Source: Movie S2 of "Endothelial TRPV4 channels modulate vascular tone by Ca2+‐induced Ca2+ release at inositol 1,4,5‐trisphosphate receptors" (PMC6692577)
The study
The authors open small mesenteric arteries from male Sprague-Dawley rats, pin them flat with the endothelium exposed, load the endothelial cells with the calcium indicator Cal-520/AM (brighter when calcium rises), and image them by fluorescence microscopy while perfusing drugs. They test how calcium entry through TRPV4 channels and calcium held in internal stores contribute to endothelial signals and to vessel tone.

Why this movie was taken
It is part of the basic description of the response to GSK1016790A (GSK, 20 nM), a selective TRPV4 agonist. Single panel. The pseudo-colour is not raw fluorescence: it comes from sequential subtraction of frames, so it marks where the calcium signal is changing; the background is dark blue, and no colour scale is given. White lines are endothelial cell outlines. Acquired at 20 Hz; printed clock runs from 0.00 to 28.40 s. Scale bar 20 µm (probably the white block at bottom right). The time of GSK addition is not stated for this movie.

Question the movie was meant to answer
Where and when does calcium change in the outlined cells during GSK exposure, and how are changes in different cells related in space and time, if at all?

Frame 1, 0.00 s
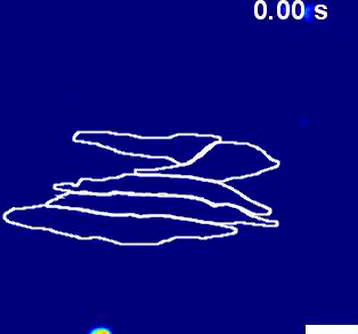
The inner lining of a small mesenteric artery is a single sheet of thin, elongated endothelial cells, normally aligned with blood flow; five neighbours with a shared long axis are outlined here. Each cell keeps cytosolic calcium far below the levels outside it and inside its endoplasmic reticulum, so brief openings of channels in either membrane produce a signal. TRPV4 admits calcium across the plasma membrane, while IP3 receptors release it from the store. In other work on these arteries, such rises drive nitric oxide production and open calcium-activated potassium channels, relaxing the underlying muscle. GSK opens TRPV4 directly, so the experiment asks whether entry stays local, recruits store release to spread through a cell, or is coordinated with neighbours. Gap junctions are one candidate route, although IP3-evoked waves in mesenteric endothelium still cross cells when they are blocked (PMC12243451).

At this moment the five outlined cells show no detectable calcium change. Because the signal comes from frame subtraction, this means steady calcium, not necessarily low calcium. The sheet is not wholly silent: one compact, strong change lies in an unoutlined region at the field's lower edge, with weaker ones near the opposite edge and just beyond the outlined group. The strong one is probably a local release or entry event, but one frame cannot distinguish them, nor tell whether GSK has arrived.

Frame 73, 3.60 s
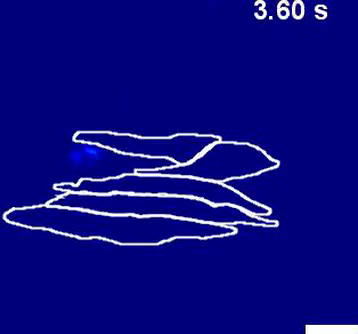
An endothelial cell without a drawn outline, lying between the uppermost outlined cell and the group below it, produces a local calcium rise that spreads a few micrometres and then stalls. It starts as a faint spot near 1.2-1.4 s, is strongest and broadest at about 2.2 s, and has lost more than half its strength by 2.8 s. It then revives weakly as a ring about 12 µm long near 3.2 s and is nearly gone now. Because the signal reports change, the ring suggests that calcium has stopped rising at the centre while the edge still rises; it need not have returned to rest.

Probably a few IP3 receptor clusters recruited one another through calcium-induced release, and a second, outer set fired late, without enough excitability to sustain a cell-wide wave. Prolonged TRPV4 entry with buffered diffusion could also spread this far, but would not by itself explain the dip and revival.

The five outlined cells remain unchanged, so this rise does not visibly cross to them. The weak spot just beyond the group strengthens until about 0.5 s and is gone by 0.9 s, and another flickers at the field's edge around 2.6-3.2 s; neither has a visible link to this site.

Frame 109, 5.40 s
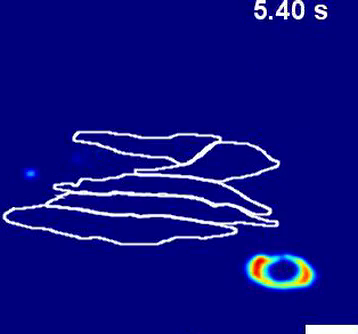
An unoutlined endothelial cell just beyond the lower outlined cells launches a calcium wave that, unlike the earlier stalled rise, keeps going. It begins at one small site near 3.9 s, intensifies by 4.2 s and opens into a ring by 4.8 s. By 5.4 s its width has nearly stopped growing, probably at the cell's side borders, while two strong fronts move apart along the length at roughly 8-9 µm/s each. These figures take the white block as a whole 20 µm bar; it runs off the image, so if it is cropped, true distances and speeds are smaller.

The fronts do not weaken with distance, as they would if calcium simply diffused from one entry site. Each stretch of store is therefore probably releasing in turn, as calcium sensitises neighbouring IP3 receptors. TRPV4 entry could be the trigger, but its contribution is not visible here. The enlarging centre has stopped rising, not necessarily recovered.

A separate weak spot grows beyond the opposite end of the group, with no visible connection. The five outlined cells stay unchanged.

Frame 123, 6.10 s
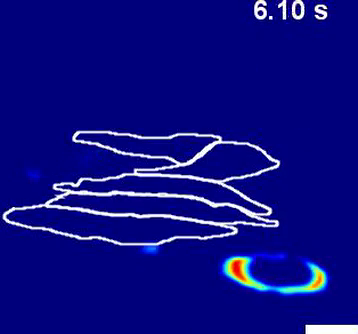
The calcium wave in the unoutlined cell keeps regenerating along the cell's long axis, but its two fronts no longer match. The front moving toward the outlined group covers about 8 µm in 0.7 s (roughly 11-12 µm/s) and stays strong. The opposite front advances at about 6-7 µm/s and weakens somewhat. Denser store or IP3 receptor clusters, or more IP3, on the faster side could explain this, as could cell shape. Calcium change along one side wall has almost vanished while the other side fades more slowly, which supports the cell's width being the limit.

A new rise starts near 6.0 s and is distinct by 6.1 s, against the outer edge of the lowest outlined cell. It lies more than 20 µm ahead of the faster front, with steady calcium between, so the wave has not simply arrived there. It is probably a separate initiation site, though whether it is in the same cell is unclear.

The weak spot beyond the group's far end fades without spreading, and the outlined cells' interiors remain unchanged.

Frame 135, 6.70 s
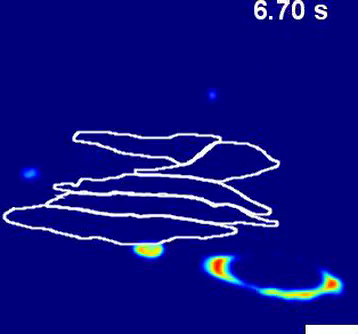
Two initiation sites now drive calcium rises at once, and neither visibly started the other. The newer one, beside the lowest outlined cell, peaks in rate near 6.5 s and widens to about 12 µm, still some 15 µm from the approaching front. It stays flattened against that cell's border, so the membrane probably confines it within an unoutlined neighbour; any gap-junction flux is too small to see.

In the wave cell, the front moving toward the group holds about 11 µm/s. The opposite front, weakening earlier, strengthens and speeds up to roughly 9 µm/s as a faint rise just ahead merges into a pointed tip. A release site probably ignited there, though a tapering cell end could also concentrate the signal. The far side margin is rising faster again, correcting my reading that it was simply fading.

The weak spot beyond the group's far end returns, and another appears beyond the uppermost outlined cell, suggesting scattered local activity. The outlined interiors stay unchanged.

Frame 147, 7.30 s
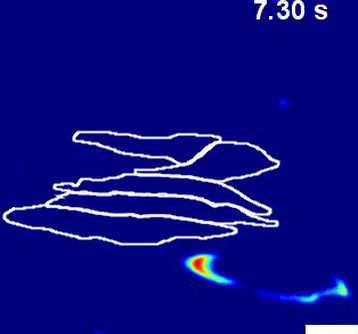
The endothelial wave cell now sustains only one vigorous front. The front heading toward the other initiation site gains about 8 µm in 0.6 s (roughly 13 µm/s) without weakening, so each stretch of store is probably still triggering the next. Its middle leads and one margin trails, perhaps because release sites are sparser there or membrane pumps remove calcium.

At the opposite end, the leading edge slows to about 4-5 µm/s and fades, while the rise along the side margin dies away from the origin outward. Having reached a tapering cell end fits this better than a newly ignited site, although local store depletion could look similar.

The rise beside the lowest outlined cell ends by about 7.1 s without spreading; calcium there may still be elevated. The front remains about 8 µm short of it, so the two never met while both were active. Whether the front enters this patch will test whether they share a cell.

Weak spots elsewhere come and go separately; the outlined cells stay unchanged.

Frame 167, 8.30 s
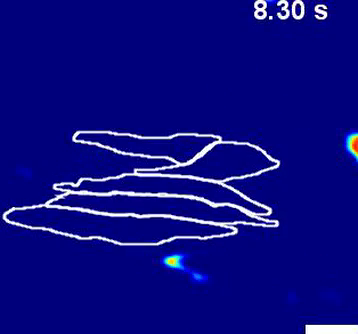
The last vigorous front in the endothelial wave cell is losing drive. It gains about 8 µm in 1.0 s, slowing from roughly 10 to 6-7 µm/s while weakening and narrowing. A tapering cell end would leave fewer release sites across the front; depleted store, less IP3 or fewer receptors could also make each step harder to trigger. The trailing margin separates into a small patch still rising behind the tip, as expected if release sites are unevenly spaced. The opposite end falls nearly silent by 7.65 s, so that wave has stopped. The front is only now nearing the earlier patch beside the lowest outlined cell, and the same-cell question remains open.

A separate rise appears at the field's edge, beyond the outlined cells' ends, from about 7.8 s, and grows strong by 8.3 s. It lies some 50 µm from the wave's silenced end with no visible bridge, but because the view cuts it off, it could be a local initiation or a wave arriving from outside. The outlined cells stay unchanged.

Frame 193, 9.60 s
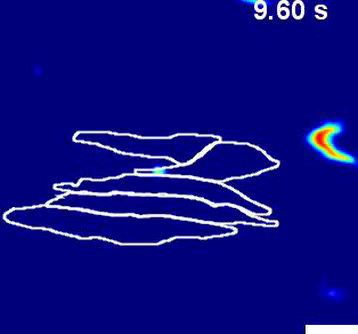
A second unoutlined endothelial cell now carries a regenerating calcium wave. The rise first seen at the field's edge becomes a crescent-shaped front that travels about 15 µm toward the outlined group at a nearly constant 11-12 µm/s, close to the first wave's faster front, and stays strong. That suggests the same relay of store release. The middle leads and the arms trail, one much longer, while calcium stops rising behind. Where the wave began remains out of view.

The first wave ends: its tip barely advances after 8.3 s and is almost gone by 8.75 s, with no visible revival of the earlier patch.

The first rise within an outline appears, faint at 9.4 s and clear by 9.6 s, in the thin tail of the broad outlined cell, about 5 µm across. The new front is still roughly 55 µm away with steady calcium between, so this is probably independent initiation. The tail is so narrow that a bordering cell could be the source.

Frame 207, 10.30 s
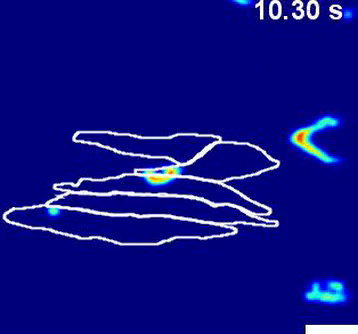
The outlined cells are now joining in. The rise at the broad cell's thin tail opens into a partial ring about 14 µm long, with its middle no longer rising. From about 9.8-9.95 s the ring extends across the drawn border into the outlined cell below, with no visible pause. One cell with overlapping or imprecisely drawn margins would look like this, but so could two well-coupled neighbours: IP3-evoked waves in mesenteric endothelium cross many cells at an effective 70 µm/s or so (PMC12243451), so a border need not add a visible delay. A second small rise starts near 9.95 s just inside the lowest outlined cell, some 40 µm away with steady calcium between, so it probably began independently.

The second wave slows to roughly 9 µm/s. Its tip stays strong, but its arms thin and weaken, perhaps from narrowing cell shape or waning release along the side walls.

In an unoutlined area beyond the lower cells, several small foci strengthen together into a patch about 16 µm wide. This looks like scattered sites activating nearly in parallel, rather than one travelling front; whether TRPV4 or store channels supply them is unclear.

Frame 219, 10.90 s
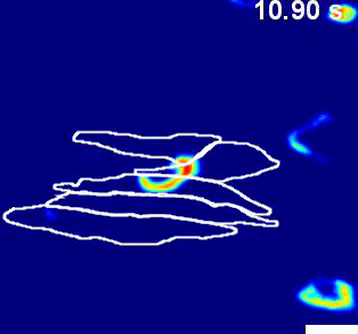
The broad outlined cell now appears to carry a regenerating calcium wave from its thin tail into its wider body. That end of the ring intensifies and advances at roughly 10 µm/s, probably because more store lies ahead. The ring's other side, in the outlined cell below, spreads at only about 3-5 µm/s and is nearing that cell's far border. The two halves remain one continuous curve, so overlapping margins and exchange between cells both remain possible; signal also overlaps the uppermost cell's tip, perhaps through blur.

The second wave dies as its tip gains barely 1-2 µm and fades, a few micrometres short of the broad cell. It has probably reached its own cell's end, with no visible relay into its neighbour.

The lowest outlined cell's spot fades without spreading. The patch beyond the lower cells opens into a partial ring expanding at about 4-5 µm/s, so my parallel-activation reading covers only its start: the merged sites now drive a front. Another rise ignites separately in a far corner.

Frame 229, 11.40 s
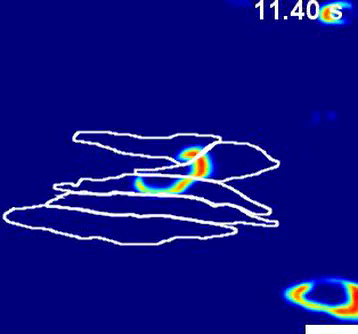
The wave started in the broad outlined cell's tail keeps regenerating into the body at about 10-12 µm/s, staying strong as the cell widens, as expected of relayed store release. Its upper arm now curls strongly into the tip of the uppermost outlined cell, too bright to dismiss as blur as I suggested earlier. One continuous curve spans three outlines with no visible pause, which leaves overlapping cell margins, imprecise outlines and tightly coupled neighbours all open. In the cell below, the lower arm reaches the far border and thins without crossing, so that membrane probably is a real limit; along that cell's length, away from the broad body, it gains only about 3 µm/s.

The ring beyond the lower cells intensifies, and its end nearer the group speeds up to roughly 10 µm/s, so merged sites now drive a vigorous wave. The far-corner rise opens into a crescent. The second wave is down to faint remnants, and the lowest outlined cell's spot disappears.

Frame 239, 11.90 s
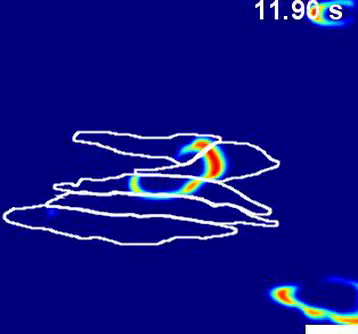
The broad outlined cell's wave now fills almost the whole width of its body, strengthening while holding about 10 µm/s. Diffusion from the thin tail should weaken as the cell widens, so store release is probably being renewed along the front. In the cell below, the part joined to this front keeps it close company at about 8 µm/s, whereas the opposite arm gains only about 4 µm/s, so the two outlines either overlap or are tightly coupled there.

The arm along that cell's far border fades almost completely inside the cell, yet from about 11.7 s a faint rise begins just across the drawn line, in the next outlined cell. It is still too weak to tell a fresh release from calcium leaking across or from optical spread at the border.

The wave beyond the lower cells and the far-corner wave also advance at about 10 µm/s, but opposite to the broad cell's front, so no single wave is sweeping the sheet. The former loses one side margin while the other becomes beaded, perhaps from uneven release sites.

A faint spot inside the lowest outlined cell appears near 11.7 s without spreading, probably its earlier site reactivating.

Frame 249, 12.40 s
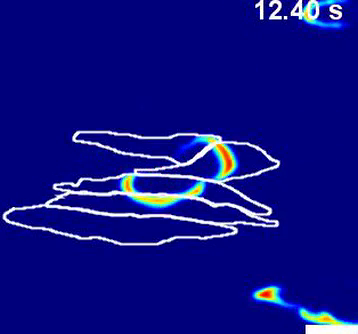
Calcium release now takes hold in a further outlined cell. The faint rise just across the far border of the cell below the broad one strengthens steadily and bulges 3-4 µm into the next outlined cell by 12.4 s. The arm weakened as it met the border and recovered beyond it, yet it kept advancing at about 4-5 µm/s throughout. A fade and recovery is what a relay between cells could produce, with the neighbour's own store firing once triggered. Diffusion of calcium or IP3 through gap junctions is one route; in mesenteric endothelium, IP3-evoked waves spread normally with gap junctions blocked, apparently by receptor activation in the touching cell (PMC12243451). Misplaced outlines or overlapping margins remain possible.

The continuous curve also splits. The broad cell's front holds roughly 9-10 µm/s, while the part below lags at about 5 µm/s or less and a gap opens between them. That weakens a single-cell explanation: these are probably separate cells, or at least separately sustained fronts. The arm in the uppermost cell fades without invading its body.

Beyond the lower cells, the wave tip speeds up to about 13 µm/s as its side margin detaches. The far-corner wave slows and weakens, and the lowest cell's faint spot disappears without spreading.

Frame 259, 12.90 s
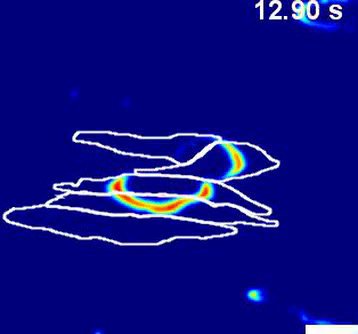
The ring below the broad outlined cell is now regenerating across two outlines. The part that crossed the drawn border strengthens and advances another 2-3 µm (about 5 µm/s) toward the next cell's far wall, so store release is probably being renewed there; a passive leak should weaken. Along the cells' length, both arms also intensify and speed up to roughly 7-8 µm/s, from about 4-5. The curve stays smooth across the border, with no step or separate ignition point. That swings some weight back from junctional relay toward overlapping or misplaced outlines, although the earlier fade and recovery still suits a relay.

The broad cell's front slows slightly to about 8 µm/s and weakens as the body starts to taper, while the gap to the ring below widens, so the two fronts are sustained separately. The uppermost cell's arm is almost gone.

Beyond the lower cells, the wave shrinks to a small fading tip, probably near its cell's end. The far-corner wave also dies down, and faint separate spots appear elsewhere.

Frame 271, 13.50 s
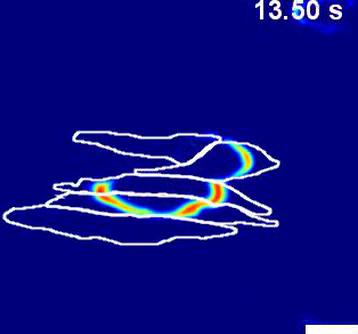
Store release has probably now spread across the full width of both cells in the shared ring. The ring's leading edge meets the far wall of the second outlined cell near 13.2 s. Release there then weakens; only a faint rise hugs the lowest outlined cell's side of the line from about 13.4 s, without moving inward, so that wall looks like a barrier or a poorly coupled contact. Optical spread could explain so thin a signal. With no width left, the wave splits into two fronts running along the cells. One gains about 6 µm (10-11 µm/s), faster than before, perhaps because the narrowing cell concentrates released calcium. The other gains about 5 µm (7-8 µm/s).

On this slower side, a kink has formed at the drawn border, with the second cell's front trailing. This favours two separate cells with delayed coupling, against my swing back to misplaced outlines, although the smooth curve on the other side leaves that open.

The broad cell's front slows to about 6 µm/s and weakens toward its tapering tip. The wave beyond the lower cells ends by 13.3 s, and the far-corner wave nearly disappears.

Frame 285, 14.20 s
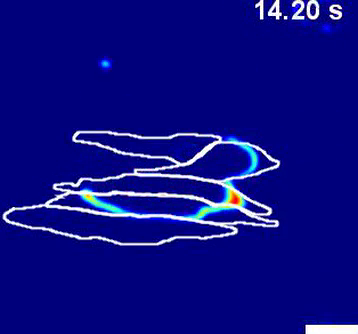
The paired fronts are coming apart on the side where the kink formed. In the cell below the broad one, the front keeps regenerating at about 10 µm/s and stays strong, concentrating against the shared border as the cell narrows. Next door, the front gains only about 4-5 µm (6-7 µm/s) and weakens, so its lag grows to roughly 12 µm, bridged by a thin rise along the border. Two cells with different excitability, the leader perhaps feeding the follower across their contact by whatever route, now fit better than misplaced outlines, although optical overlap at the border could contribute.

At the opposite end, the curve still crosses smoothly, advancing about 8 µm/s, but release in the first cell shrinks to a small spot as its tail thins. The broad cell's front slows to about 4 µm/s and fades some 9 µm short of the tip, so waning release is likelier than arrival at the cell's end.

The lowest outlined cell's interior remains unchanged, with only the faint rise along its upper border persisting. A separate spot ignites near 14 s, well beyond the uppermost cell.

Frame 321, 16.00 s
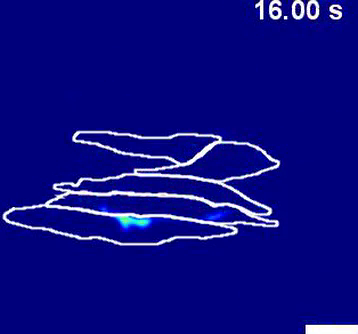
Calcium release now appears in the lowest outlined cell, about 2 s after the ring stalled at its wall. The faint rise along that border never fully disappears in between; it starts to grow near 15.2 s, becomes distinct by 15.4 s, and by 16.0 s is a two-lobed patch about 13 µm long reaching some 4-5 µm into the cell. So the wall was not the lasting barrier I proposed. A slow relay across the contact fits, because the signal there is continuous: calcium, IP3 or a contact-triggered signal could build until local stores fire, as at the previous border. Independent TRPV4-triggered initiation remains possible, though it would have to coincide with the stalled contact.

The leading front in the cell below the broad one stays strong to 15.1 s at roughly 9-11 µm/s, then dies in the narrow tip by 15.7 s, so it probably ran out of cell. Its neighbour's front crawls and fades well short of its own tip, suggesting lower excitability. The opposite arms fade by 15.1 s. The broad cell's front dies about 7 µm short of its tip, supporting waning release. The spot beyond the uppermost cell flares and ends without spreading far.

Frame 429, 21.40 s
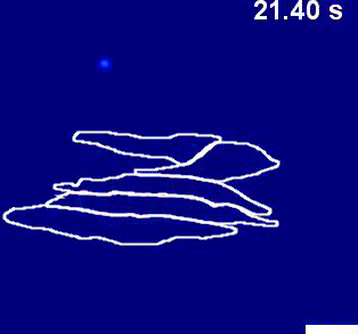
The outlined endothelial cells finish this burst of release and fall quiet. In the lowest outlined cell, the patch splits by 16.9 s: one part strengthens and moves 3-4 µm deeper (about 5 µm/s), then is nearly gone by 17.5 s, some 4 µm short of the far wall. Growing stronger away from the border suggests its own store fired, but too few neighbouring sites followed to carry a wave along the cell.

The other part forms an arc reaching across the border through the neighbour's width. That could be a signal passing back, but its smooth crossing reopens the case for overlapping margins. It creeps at about 4 µm/s and dies by 18.8 s. I wrote off this neighbour too early: its opposite front also briefly revives before fading.

Afterwards only isolated rises appear, outside the outlines. Two are at sites seen before: the lower field edge, around 20.4-21.1 s, and the spot beyond the uppermost cell that flared near 14.5 s, returning weakly now. Depleted stores or inactivated IP3 receptors could explain the quiet in the cells that were swept, but most of the uppermost and lowest cells never released and are quiet too, so a lack of triggers is as likely. Steady TRPV4 entry could continue unseen, since calcium need only be stable.

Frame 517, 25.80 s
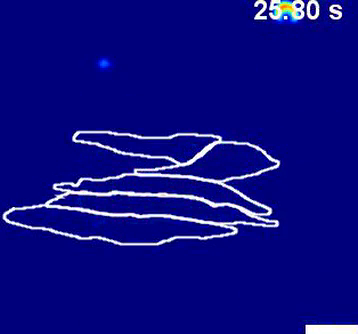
The lull is ending: scattered release or entry sites fire again, and one appears able to start a wave. A strong, compact rise 8-10 µm long ignites some 12 µm beyond the uppermost outlined cell near 22.5 s, peaks at about 22.95 s and is gone by 23.4 s without spreading. A large local rise is evidently not enough; neighbouring IP3 receptors must also be ready to respond.

The lowest outlined cell has a moderate rise just inside the border, beside where late release entered earlier. It lasts from about 23.3 to 24.5 s, barely moves and disappears. With its neighbour quiet, local initiation fits better than relay.

At the field's edge, a focus visible by 24.9 s opens into a crescent by 25.8 s, advancing about 4 µm away from the group, consistent with renewed store release. The weak spot seen at 21.4 s falls silent, then returns at the same place, which also flared near 14.5 s. Three activations at one point suggest a fixed channel cluster, whether TRPV4 or IP3 receptors.

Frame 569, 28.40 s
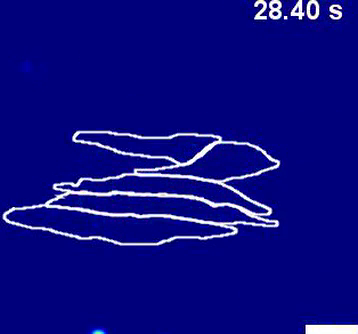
Store release can start again outside the outlined cells, but it does not yet carry far. The recurring spot beyond the uppermost cell becomes a strong rise 8-10 µm wide by 26.25 s, then splits into two fronts along the cells' shared long axis. One restrengthens while moving at about 6-7 µm/s; the other slows, weakens and ends first, and both are gone by 27.4 s. That outward renewal suggests nearby IP3 receptors were recruited, but too few were ready to sustain a wave.

A second focus ignites by 27.1 s about 19 µm ahead of the stronger front, with steady calcium between, so it probably began independently. It creeps a few micrometres further away and nearly vanishes by 28.4 s. A weaker spot flickers outside the broad cell's far end at 27.0-27.5 s. The edge crescent I took as a possible wave fades by about 26.35 s without spreading further in view.

The focus at the opposite field edge that was active at the start and near 21 s fires again, while the outlined cells stay quiet. Activity is therefore mostly asynchronous, with apparent cell-to-cell spread only occasional; TRPV4's share remains unresolved.

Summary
Endothelial cells hold low cytosolic calcium against steep gradients from outside and from the endoplasmic reticulum, so opening TRPV4 channels or store IP3 receptors raises it. Here, most rises begin at small, scattered sites. Some stall (about 1.2-3.6 s); others become waves that travel at roughly 7-13 µm/s without steadily weakening, which suggests each stretch of store triggers the next. (Speeds assume the white block is a whole 20 µm bar; if it is cropped, they are smaller.) Unoutlined cells act first, with waves at about 3.9-8.8 s and 7.8-11.2 s. From 9.4 s the outlined cells join: a rise at the broad cell's tail grows into a curve spanning several outlines, splits into separate fronts, begins crossing another border near 11.7 s and releases clearly in the lowest cell at about 15-16 s. Three middle outlines are swept almost completely; only about a quarter of the uppermost and lowest ever changes. Fronts fade as cells narrow, or short of their tips. From about 19 s the outlined cells are mostly quiet, and later rises elsewhere spread only a little. Incomplete recovery of stores or receptors could contribute, but regions that never released are quiet too. What TRPV4 supplies remains unseen.

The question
The movie answers this partly. It shows clearly that calcium change starts at small sites at different times, and that waves run mainly along each cell's long axis, in different directions (11.40 s). Most events have no visible link: at 7.30 s the nearby active sites stay apart. Apparent exceptions are the shared curve at 11.40 s, the crossing from 11.7 to 12.4 s, the ring at 13.50 s and the lowest-cell rise at 16.0 s, which grows from a faint border signal present since 13.4 s. These fit occasional coupling, but overlapping margins, imprecise outlines or coincidence remain possible. If cells are relaying, gap junctions are not the only route: IP3-evoked waves in mesenteric endothelium persist when they are blocked (PMC12243451). This movie alone has no GSK timing, baseline or blockers. The companion recordings make the GSK link plausible: one is nearly silent before GSK, then shows small events and widespread waves about 2 min after addition, and in the other, activity largely subsides on washout. None of them separates TRPV4 entry from store release.

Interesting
1. Some sites fire repeatedly. The lower field edge is active at 0.00, faintly near 7.45, weakly at 13.0, then at 20.4-21.1 and from 28.2 s, a spacing of about 6-8 s. The site beyond the uppermost cell fires at about 14.5, 21.5 and 26.2 s. These could be fixed channel clusters with a recovery period. Recurrence is fairly certain; identity and rhythm are not. Test: longer recordings with a TRPV4 blocker or store depletion, then staining for TRPV4, IP3 receptors and gaps in the elastic lamina.

2. The wave beyond the lower cells (about 10-13 s) partly retraces ground the first wave crossed 3.5-6 s earlier. The shared strip is only about a third of the later wave's territory and lies along the first wave's side, so two adjacent or overlapping cells are at least as likely as one cell refiring. If it is one cell, simple store depletion is a weaker explanation for quiet periods. Confidence is low. Test: membrane labelling, raw fluorescence, and paired release of caged IP3 at set intervals.

3. Crossings at drawn borders differ: some are smooth, one weakens and recovers without stopping, and one is held up for about 2 s. Contacts could be unevenly coupled. Confidence is low to moderate. Test: membrane and connexin labelling, and caged IP3 in one cell, with Gap27 and separately with phospholipase C or Gq inhibition. Carbenoxolone and 18β-glycyrrhetinic acid would mislead, because they suppress IP3-evoked release itself (PMC9328419).

